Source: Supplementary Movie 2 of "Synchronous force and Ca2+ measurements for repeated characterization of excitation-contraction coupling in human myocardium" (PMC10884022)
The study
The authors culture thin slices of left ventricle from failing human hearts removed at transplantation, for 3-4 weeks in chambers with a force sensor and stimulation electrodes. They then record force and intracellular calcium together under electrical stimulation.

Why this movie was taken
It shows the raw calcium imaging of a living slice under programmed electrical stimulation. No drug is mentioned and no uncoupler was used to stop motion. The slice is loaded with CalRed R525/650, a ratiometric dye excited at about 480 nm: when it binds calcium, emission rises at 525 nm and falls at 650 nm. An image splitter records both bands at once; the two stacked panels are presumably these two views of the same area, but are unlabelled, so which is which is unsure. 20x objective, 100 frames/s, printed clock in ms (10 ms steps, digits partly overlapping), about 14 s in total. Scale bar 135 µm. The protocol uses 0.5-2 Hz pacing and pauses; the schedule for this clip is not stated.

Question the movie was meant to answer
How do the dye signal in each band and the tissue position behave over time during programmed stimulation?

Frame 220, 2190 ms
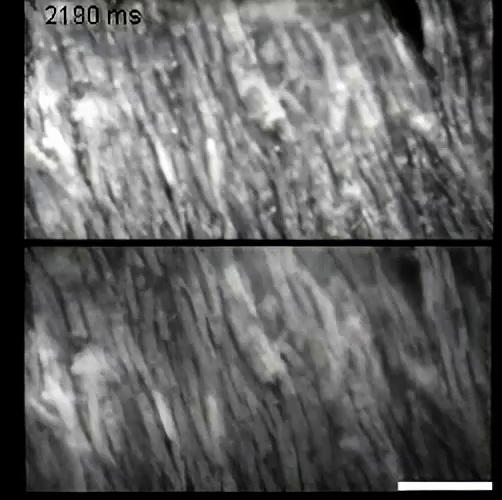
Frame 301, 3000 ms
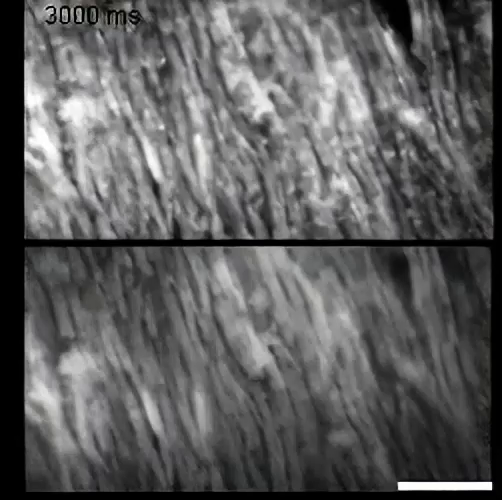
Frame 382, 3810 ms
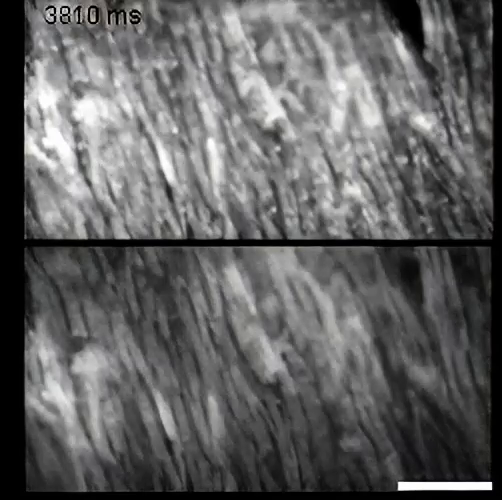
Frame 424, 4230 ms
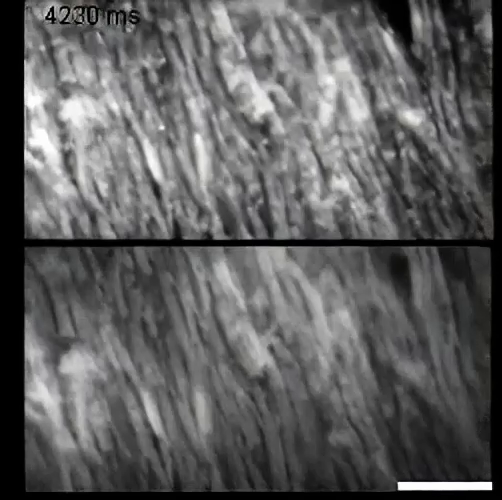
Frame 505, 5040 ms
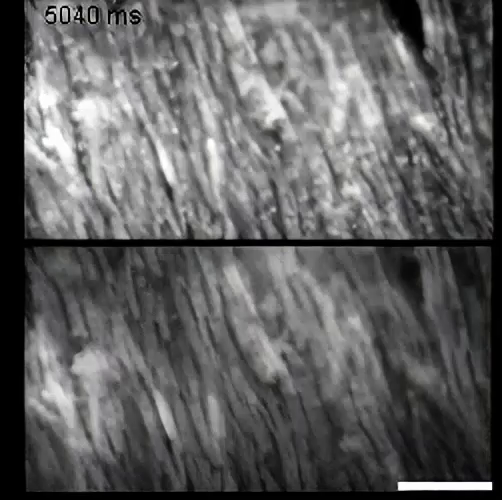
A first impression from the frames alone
Each twitch traces a one-way loop: axial shift recovers while a larger sideways shift persists, suggesting neighbouring regions contract out of step. Seen: the strands move first along their axis, swing sideways, then regain axial position (near 3150 and 4370 ms) with about 12 µm of sideways offset left. The notes explain this as early local re-lengthening, but displacement of a patch does not show that its own fibres lengthened. Inference: a tug between ends that peak at different times could pull the patch back axially while its cells are still active, or even stretch them. A mount pulling oblique to the local fibres is a simpler alternative. If regions are out of step, whole-slice force and this patch's calcium would not describe the same muscle, which matters for synchronous force-calcium loops.

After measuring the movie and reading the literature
Heart slice loops sideways, less in another movie
In all 11 beats measured in one movie, a patch of beating human heart slice shortens slightly, lets go early and returns along its fibres while still displaced sideways, but a second movie of the same patch shows a narrower loop and longer-lasting shortening, and why is untested.

What cannot be tested comes first. No file shows the mount, the rest of the slice, depth, or force recorded together with these frames, so the cause of the loop stays open.

The loop itself is real. In 11 of 11 beats and both colour bands of one slice, the tissue moves about 13 µm along its fibres, swings about 20 µm sideways, and is back at its axial start while still 12 µm aside. The edge of a hole follows the same path.

The first reader rightly warned that displacement is not strain, so I measured strain. Most motion is rigid transport, but the patch does shorten by about 1.4%. In 11/11 beats in both bands this shortening has halved before the sideways motion half-returns; in 11/11 (650 nm) and 10/11 (525 nm) it has halved before the sideways motion even peaks. A slight over-lengthening follows, clear at 650 nm (11/11) and weaker at 525 nm (9/11). Rigid motion imposed on a still frame does not create this, though its worst error, 0.32%, is as large as the 525 nm over-lengthening. Half-fields are less consistent: on the left, strain halves before the sideways peak in only 6/11 and 4/11 beats.

The printed clock appears wrong: beats fall every 1.23 printed seconds here and every 0.69 in Movie 1, while the script allows 2, 1 or 0.5 s. Assuming 0.5 Hz, sideways motion resembles the Movie 3 force trace in timing and axial motion is about twice as fast. That Movie 3 is the same slice is not stated.

Movie 1 shows the same field in bright light. The loop turns the same way in 8/8 beats but is narrower (7.5 against 11-13 µm), 7.4 µm of axial shift remains at half sideways return, and shortening is larger (3.9%) and later. This is a graded difference: there too strain halves before sideways motion half-returns, 8/8. The tracker recovers a wide loop when one is imposed.

So 'early local re-lengthening' is seen in the dye movie, though small. 'Neighbouring regions out of step' is not: visible patches peak together within the 49 ms sampling, and any partner is off-screen. Mount geometry, tilt or depth, preload, and dye or light effects remain rivals; loading lowers force only transiently.

The paper treats motion as an artefact cancelled by the ratio and concedes that heterogeneity is disregarded; no figure viewed plots strain or trajectory. Series interaction of unequal muscle is long known. What is new is one instance in one cultured human slice.

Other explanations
1) Mount or slice geometry alone (oblique pull, bowing, rotation), about 30%. For: most motion is rigid; left and right halves have opposite shear; a different preload or position could alter the loop between movies. Against: the local strain time course differs from lateral motion. Untestable here: no mount in view.
2) Out-of-plane tilt, depth or focus, about 25%. For: in-plane strain of about 1% is easily mimicked by tilt; bright-field correlation falls to 0.81 at peak and the two modes may weight different depths. Against: both colours agree; the notch edge shows the same difference between movies; fluorescence correlation stays about 0.97. Untested: no z data.
3) Tracking, sampling or clock artefact, under 5%. A loop imposed on a still frame is recovered within about 1 µm, and rigid motion gives almost no strain. The clock error rescales time, not shape.
4) Dye or blue light changing contraction between movies: possible, untested. Supplementary Fig. 5d shows force falls during loading (to roughly 70-75%) and recovers afterwards, which speaks against a lasting effect on force. Whether Movie 1 was before or after loading is not stated beyond Fig. 2a's 'after CalRed loading'.

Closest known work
Nearest opened: PMC4821177 (passages read), review of myocardial heterogeneity and in-series muscle 'duplexes', including early-activated muscle stretching muscle that activates later. Same: coupled elements deform each other. Differs: whole heart, paired preparations and models. Left as new: measured displacement loop and early strain recovery in one field of one cultured human slice, and its change between two recordings.
PMC10884022 (source, opened): same movies; motion treated only as an artefact.
PMC11327019 (passages read): sarcomeres move asynchronously, some lengthening as others shorten; sarcomere scale, mouse heart.
PMC10651213 (keyword passages only): pig slice contractility; matches were in the reference list, nothing on local strain returned.
PMC6062622 (keyword passages): calcium in trabeculae; nothing on local strain.
PMC6895104, PMC6224482, PMC5387404: abstracts only; motion and strain tracking in other cardiac preparations.

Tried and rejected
Duplicate frames: none among kept frames. Drift: positions return each beat. Tracker failure: imposed loop recovered. Strain created by rigid motion: not seen. Axis choice: basis-free circularity still differs, 0.82 and 0.73 against 0.31. My earlier wording that bright-field motion is 'nearly straight' was too strong: its absolute loop area is 145 µm² against about 200 (650) and 167 (525), and its width 7.5 µm against 13.3 and 11.1; much of the low circularity comes from larger axial excursion (24.7 µm). A travelling order inside the field was not resolved: 41 kept frames equal one beat, so beats add no intermediate phases. Could not be run: mount motion, whole-slice strain, z-motion, simultaneous force.

